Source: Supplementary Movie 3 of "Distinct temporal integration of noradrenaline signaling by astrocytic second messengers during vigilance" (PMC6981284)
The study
The authors use two-photon imaging in living mice to study how noradrenaline released from locus coeruleus axons in the cortex relates to calcium and cAMP signals in astrocytes.

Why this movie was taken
It is part of the measurement of extracellular noradrenaline around light stimulation of these axons. Neurons of the parietal cortex express nLight, a membrane-bound fluorescent sensor that brightens when extracellular noradrenaline rises; it is spread almost evenly through the neuropil. Locus coeruleus noradrenergic axons carry ChR2-EYFP, so they can be driven by light and also fluoresce themselves. Stimulation was 30 s of light pulses (10 Hz, 50 ms each). One panel, shown in false colour with no colour key. The field should be 400 × 400 µm; no scale bar. The printed clock runs from -00:09 to 00:29, about 1 s per frame. The detector was shuttered during stimulation, so time zero is probably the end of the light, but this is not stated. Anaesthesia (isoflurane) is likely but not stated for this movie.

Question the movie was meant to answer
Does nLight fluorescence in the cortex differ before and after stimulation of the axons, and if so, where and for how long?

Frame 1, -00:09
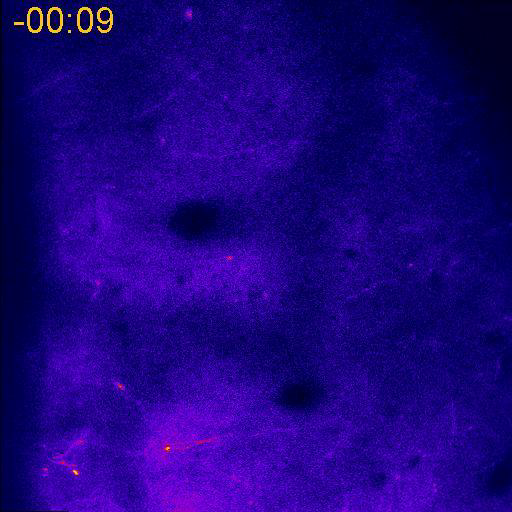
This is a patch of living parietal cortex threaded by locus coeruleus axons, which normally release noradrenaline from varicosities along their length. From other work, the transmitter spreads beyond synapses to receptors on neurons and astrocytes, and is cleared largely by reuptake (PMC7645030). Here neurons carry nLight on their membranes, so their intermingled dendrites and axons report extracellular noradrenaline. Light will open ChR2 in the noradrenergic fibres, depolarise them and, if they release, brighten the sensor.

The tissue is probably at its pre-stimulus baseline, with nLight giving a dim, diffuse glow through the neuropil. This glow sets the reference but cannot by itself give a noradrenaline concentration. Its patchiness could reflect sensor expression, depth or shadowing by overlying vessels as easily as local transmitter; a broad dark band winding past the two large ovals has the shape of such a vessel shadow. The few bright threads and beads, clearest in the close-up, are probably ChR2-EYFP axons and varicosities; their brightness marks the fibre label, not release. The two sensor-free ovals, roughly 42 by 28 µm and 30 by 21 µm, are probably penetrating blood vessels, and the smaller dark spots may be cell bodies or capillaries. If stimulation raises noradrenaline, the neuropil between the fibres should brighten, either near axons or across the whole tissue, then fade as transmitter is cleared.

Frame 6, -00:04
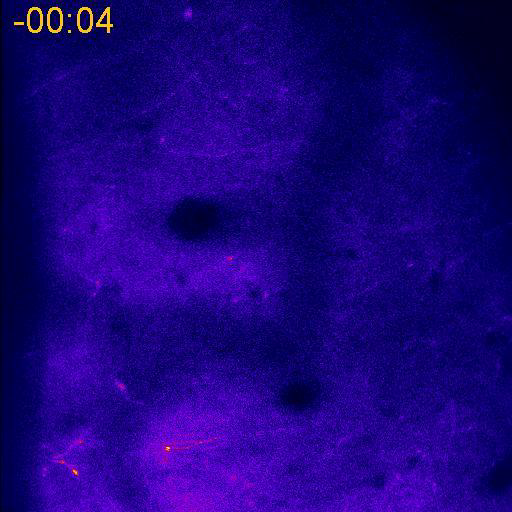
The cortex holds a steady baseline in most of its neuropil, while one vessel probably widens and shades the tissue beneath its parent. The upper oval's profile grows by about a tenth in area between -00:06 and -00:04, and nLight dims by roughly 8% along a winding, vessel-shaped band that runs into that oval. Neuropil outside the band stays within about 1%, and the lower vessel does not widen. A surface vessel that dilates together with its penetrating branch explains this best, because blood absorbs both the exciting and the emitted light; in other work, two-photon signals dim in the same way when vessels dilate (PMC12119086). The dimming is therefore not a fall in noradrenaline. Such spontaneous calibre changes are typical of arterioles, which the upper vessel probably is.

Away from the band, extracellular noradrenaline is either roughly constant, with any release matched by reuptake and diffusion, or varying too little for the sensor to show. A flat signal cannot distinguish low tonic release, plausible under anaesthesia, from almost none. Short stretches of the probable ChR2-EYFP axons strengthen or fade, and one fibre now resolves into two strands beside its bright bead, without matching local neuropil changes, which fits slight tissue movement better than release.

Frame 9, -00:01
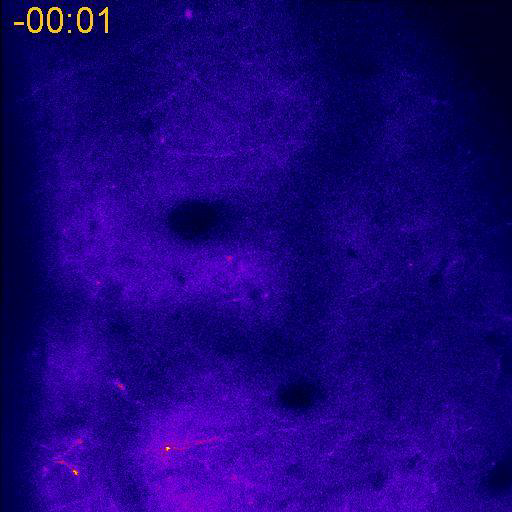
The cortex stays at rest up to the last frame before clock zero: away from the vessel shadow, nLight in the neuropil remains within about 1% of its level in the first seconds, near the labelled fibres or away from them. The upper vessel remains widened, and the band of neuropil beneath its probable parent vessel is still about 7% dimmer than at the start, after touching its lowest point near -00:03. This confines the baseline change to blood shading the tissue, so a later brightening across the unshaded neuropil would stand out clearly, whereas one limited to the band could be no more than this vessel narrowing again.

The fibre that had seemed to split beside its bright bead is a single strand again within a second, so the earlier "two strands" were probably one axon displaced during the scan, not two neighbouring axons. Another short fibre segment comes into view beside a small dark spot without its surroundings brightening, again favouring tissue movement over release.

If clock zero marks the end of the light, the 30 s of ChR2 drive falls unseen between this frame and the next. The onset of any release would then be hidden, leaving only what remains afterwards and its clearance.

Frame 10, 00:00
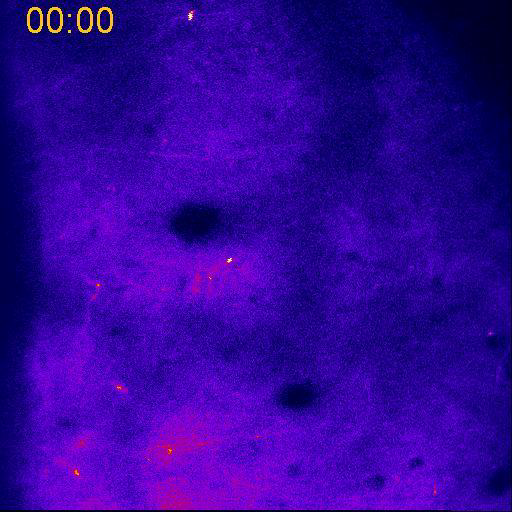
The cortex now probably holds more extracellular noradrenaline than before the clock jumped to zero. nLight is about 31% brighter in neuropil outside the vessel shadow, far beyond the 1% baseline variation there, including areas with no visible fibre. The likely sequence is that ChR2 depolarised the locus coeruleus axons, their varicosities released noradrenaline faster than reuptake could clear it, and the transmitter spread between many release sites. The absolute gain is largest where neuropil was already bright, but as a fraction of baseline the rise is nearly even, which fits one widespread increase scaled by how much sensor signal each region gives.

The vessels have changed too. The upper one has returned from its widened state to its size in the first seconds, and the lower one has a smaller profile than in any baseline frame. The shaded band gains more than its surroundings, about 40% over the frame before, so less shading by blood probably adds there. Noradrenaline constricts brain vessels in other work (PMC13454505), but the lower vessel could also simply be cut at another depth.

The vessel interiors stay dark, arguing against stray light added evenly. The tissue has also moved by one to two micrometres, some fibres have faded and other beads and segments have appeared, so a new focal plane could contribute, and the brighter beads are not evidence of release. A decline over the coming seconds with the plane steady would favour noradrenaline clearance.

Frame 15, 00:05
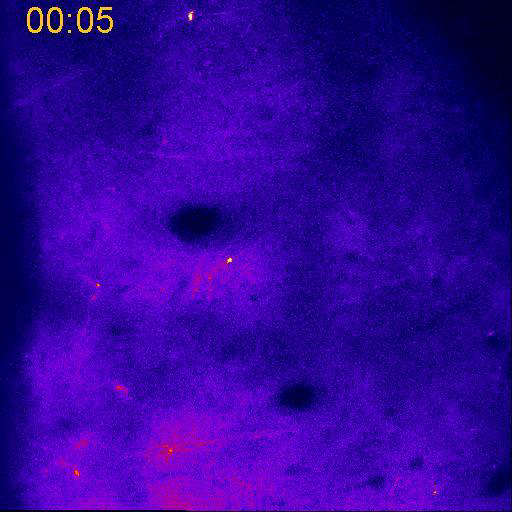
The cortex holds its raised nLight signal for five seconds after clock zero. Neuropil outside the vessel shadow is still about 31% brighter than at baseline, both near labelled fibres and away from them. If the light has ended, extracellular noradrenaline is probably still elevated: reuptake may be slow after 30 s of release over a wide area, or the axons may still be releasing. Slow unbinding from nLight could also prolong the signal after transmitter has begun to fall.

The shaded band dips for about a second near 00:01, as the upper vessel's profile briefly enlarges, and then recovers, again fitting a vessel changing calibre over the tissue. The lower vessel keeps the smaller profile it showed at zero. The tissue keeps its position and fine texture, so the focal plane is fairly steady. This argues against passing movement as the cause of the brightening, but a lasting shift at clock zero remains possible until the signal declines.

Beneath the bright bead near the upper vessel, two short strands present since clock zero persist for several seconds. They lie on a different fibre from the one that briefly looked double before stimulation, and their persistence suggests two real processes, probably neighbouring axon branches.

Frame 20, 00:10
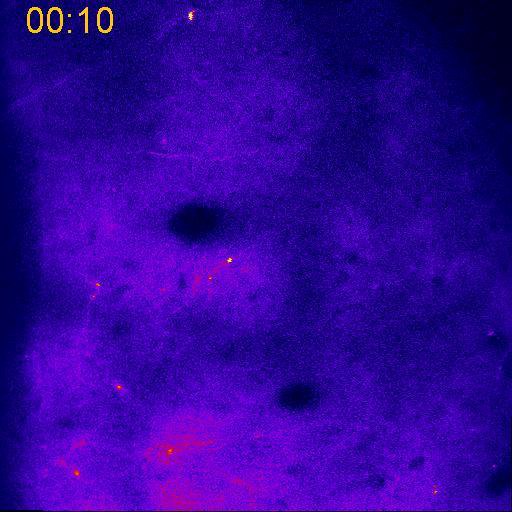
The cortex still holds nearly all of its raised nLight signal ten seconds after clock zero, so extracellular noradrenaline is probably still above baseline. Neuropil outside the vessel shadow has dimmed by only about 1% since 00:05, too little to establish clearance. The darker tissue between and beside the vessels is different: it loses about 4% over the last two seconds, along the same winding band that dimmed before stimulation, while the upper vessel's profile enlarges. This is better explained by the vessel dilating and shading the tissue than by transmitter loss.

If the light has ended, a signal that lasts this long with little loss fits slow removal from a widely loaded tissue, where diffusion only moves transmitter between equally filled regions and reuptake must do most of the clearing. Continued axon firing or slow sensor unbinding remain possible.

The lower vessel keeps its smaller profile. A long horizontal fibre sharpens, so small focal shifts continue, but the two strands remain beneath the bright bead throughout, which strengthens the reading of separate axon branches.

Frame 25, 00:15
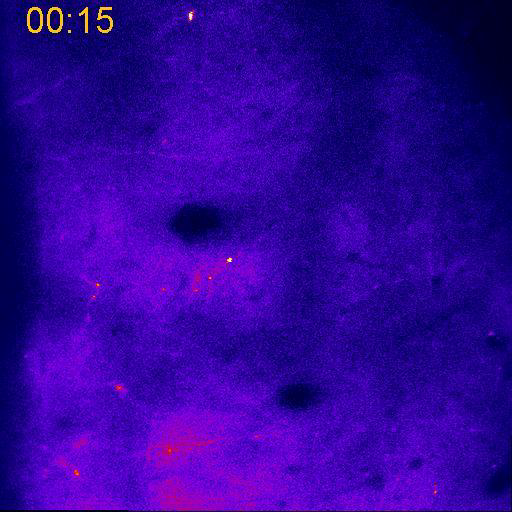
The cortex keeps its nLight signal raised at fifteen seconds, still about 29% above baseline outside the vessel shadow and without loss over this interval, so extracellular noradrenaline probably remains elevated. The shaded band that had dimmed by 00:10 brightens again within about a second and holds, while the upper vessel's profile narrows by several per cent in area. This recovery is what a vessel relaxing and contracting over the tissue would produce, and it rules out reading that dimming as the start of clearance.

If the light ended at zero, ChR2 itself is an unlikely cause of continued release, because in other work its channels close within tens of milliseconds. Slow reuptake after a long release, continued axon firing or slow unbinding from the sensor are the remaining transmitter explanations. A lasting focal shift at clock zero also becomes harder to dismiss without a decline.

The lower vessel keeps the smaller profile it has had since clock zero. The long horizontal fibre fades while the surrounding neuropil holds, which fits slight tissue movement.

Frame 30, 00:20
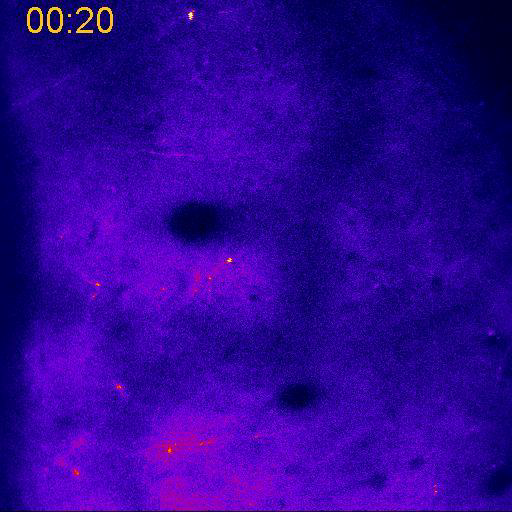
The cortex keeps its raised nLight signal at twenty seconds, but the upper vessel probably dilates and darkens the tissue under its parent. Over the last two or three seconds its mean width grows from about 33 to 35 µm and nLight falls by roughly 6–7% along the winding band between the vessels and into the edge of the brighter tissue. Neuropil outside that band loses only about 1%. Clearance of a widely spread transmitter should dim the sensor broadly, so I read this as blood absorbing light, and extracellular noradrenaline as still elevated, nearly 29% above the baseline signal in the unshaded neuropil.

The same vessel and the same band changed together before stimulation, when the tissue hardly moved, which makes a true calibre change likelier than a new optical section. Slow arteriole oscillation of this kind is known as vasomotion, and its recurrence here after stimulation suggests that the vessel is not locked in constriction. The lower vessel does not widen.

Part of the long horizontal fibre sharpens and a small dark spot reappears near the bright bead, so slight focal movement accompanies the dilation and may contribute. A continued, field-wide fall would favour clearance.

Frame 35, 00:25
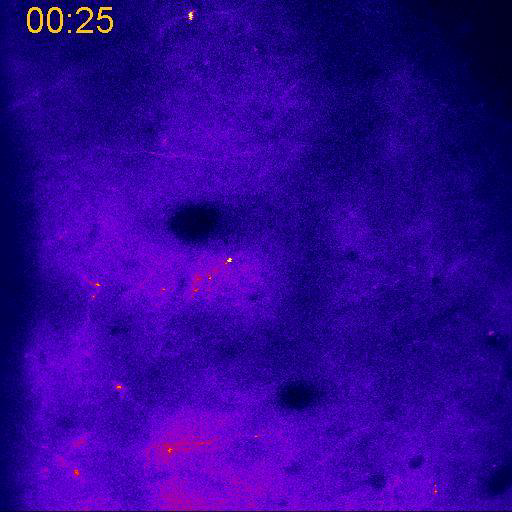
The cortex still holds its raised nLight signal at twenty-five seconds, nearly 29% above baseline outside the vessel shadow, so extracellular noradrenaline probably remains elevated across much of the field. The band that darkened near 00:20 recovers partly by 00:22 as the upper vessel narrows again, then begins to dim as the vessel's profile slowly grows. This second reversal fits repeated vessel dilation and contraction, not clearance.

In other work, even a slow, high-affinity noradrenaline sensor switches off with a time constant near 7 s (PMC13615494), so slow unbinding alone becomes a weaker explanation if nLight is similar; lingering transmitter or continued axon firing fits better. A lasting focal shift is still not excluded. If the elevation is real, astrocytes here would be bathed in noradrenaline for tens of seconds, long enough to engage slower cAMP signalling as well as calcium, though this movie reports neither.

Beads sharpen along the paired axon branches without matching neuropil changes, which again suggests slight tissue movement.

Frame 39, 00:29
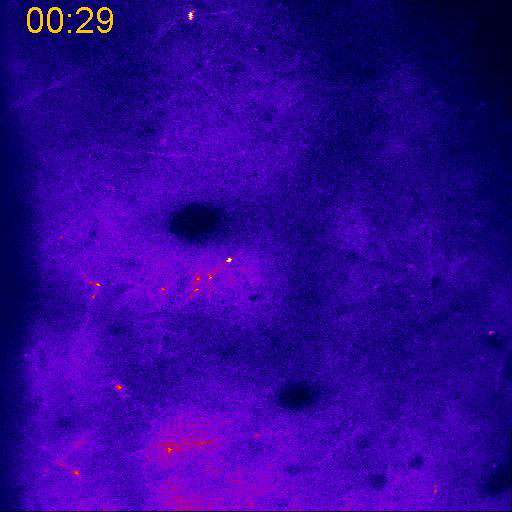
The cortex keeps its nLight signal raised to the end of the recording, about 29% above baseline outside the vessel shadow, so extracellular noradrenaline probably remains elevated twenty-nine seconds after clock zero. The upper vessel dilates once more at 00:26–00:28 and the shaded band dims by about 4–5%, then both partly recover by the last frame, so this dip again belongs to blood and not to transmitter. In unshaded neuropil the signal has eased only from 31% above baseline just after zero, near labelled fibres and far from them alike. That slow loss could be early clearance, but bleaching or slight focal creep would look the same.

Across the movie, the tissue steps up at clock zero and then stays on a nearly level plateau. If this is transmitter, it has spread widely and is being cleared slowly, or the axons are still releasing it; the movie sets only a minimum duration. A lasting focal shift or an effect of the light itself is not excluded; stimulating tissue without ChR2 would test the latter. The lower vessel still has the smaller profile it took on at zero.

Beads sharpen along the paired strands, and a thin thread links them to the bright bead, so they may be branches of one axon. Their sharpening without neuropil brightening again suggests movement, not release.

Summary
In this cortex, locus coeruleus axons release noradrenaline from varicosities, and nLight on neuronal membranes reports how much collects outside cells. From other work, the transmitter diffuses to neurons and astrocytes and is removed largely by reuptake (PMC7645030). From -00:09 to -00:01 most neuropil stayed within about 1%, so any tonic release was balanced by clearance or too small to detect. At 00:00 nLight was about 31% brighter in neuropil outside vessel shadows, both near visible fibres and away from them. The probable cause is ChR2-driven release during the unseen stimulation, with transmitter from many varicosities merging into a widespread pool. The signal then stayed raised, easing only to about 29% by 00:29. Throughout, the upper vessel repeatedly widened and narrowed, and a winding band of neuropil dimmed each time it widened, before stimulation as well as near 00:10, 00:20 and 00:27. These dips are probably blood shading the tissue, not changes in noradrenaline. The tissue also moved by one to two micrometres at 00:00 and changed fine texture, so a lasting change of focal plane may contribute.

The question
Largely answered. nLight fluorescence differs before and after stimulation: outside the vessel shadow it rises by about 31% at clock zero and is still up by 29% at 00:29. The increase covers the measured field and is nearly the same fraction everywhere, about 30–32% from a few micrometres to some 60 µm from the nearest visible fibre. The band under the vessel gains more, probably because less blood shades it. The rise lasts at least 29 s after clock zero, and its end is not recorded. Its onset is hidden if the light fell before zero. Raised extracellular noradrenaline is the likeliest explanation: baseline dilation of the upper vessel changed unshaded neuropil by only about 1%, far less than this step. With a shift of plane at the same moment, no clear return and no control without ChR2, this movie alone cannot prove it or give a concentration.

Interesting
The fractional rise is almost uniform, although the absolute gain is largest where tissue was already bright. This fits a noradrenaline increase shared by the whole field and scaled by local sensor signal; denser release in bright patches would have raised their fraction, and it does not. Confidence is good for the uniformity and moderate for its cause, since a light effect on the sensor could also be uniform. Stimulation without ChR2, or a sensor that cannot bind noradrenaline, would separate them.

The upper vessel behaves like an arteriole, swinging between about 33 and 35 µm every several seconds and shading tissue under a winding band by up to 9%. In other work vessel dilation dims two-photon signals in this way (PMC12119086). The lower vessel looks roughly 5–9% narrower after clock zero and stays so. That could be constriction by noradrenaline, a known vasoconstrictor (PMC13454505), or a new section through the vessel. Confidence is good for the shading and low for constriction. A plasma dye imaged in depth through stimulation would test it.

The plateau loses only about a tenth of the rise in 29 s. Clearance may be overwhelmed after long release, axons may still fire, or nLight may be saturated and hide a decline. In the companion movie of astrocyte cAMP after the same 30 s of light, the signal also outlasts stimulation, but has lost more than half its rise by 30 s. Confidence in the plateau is good, in any one cause low. Graded stimulation, longer recording and a reuptake blocker would test this.

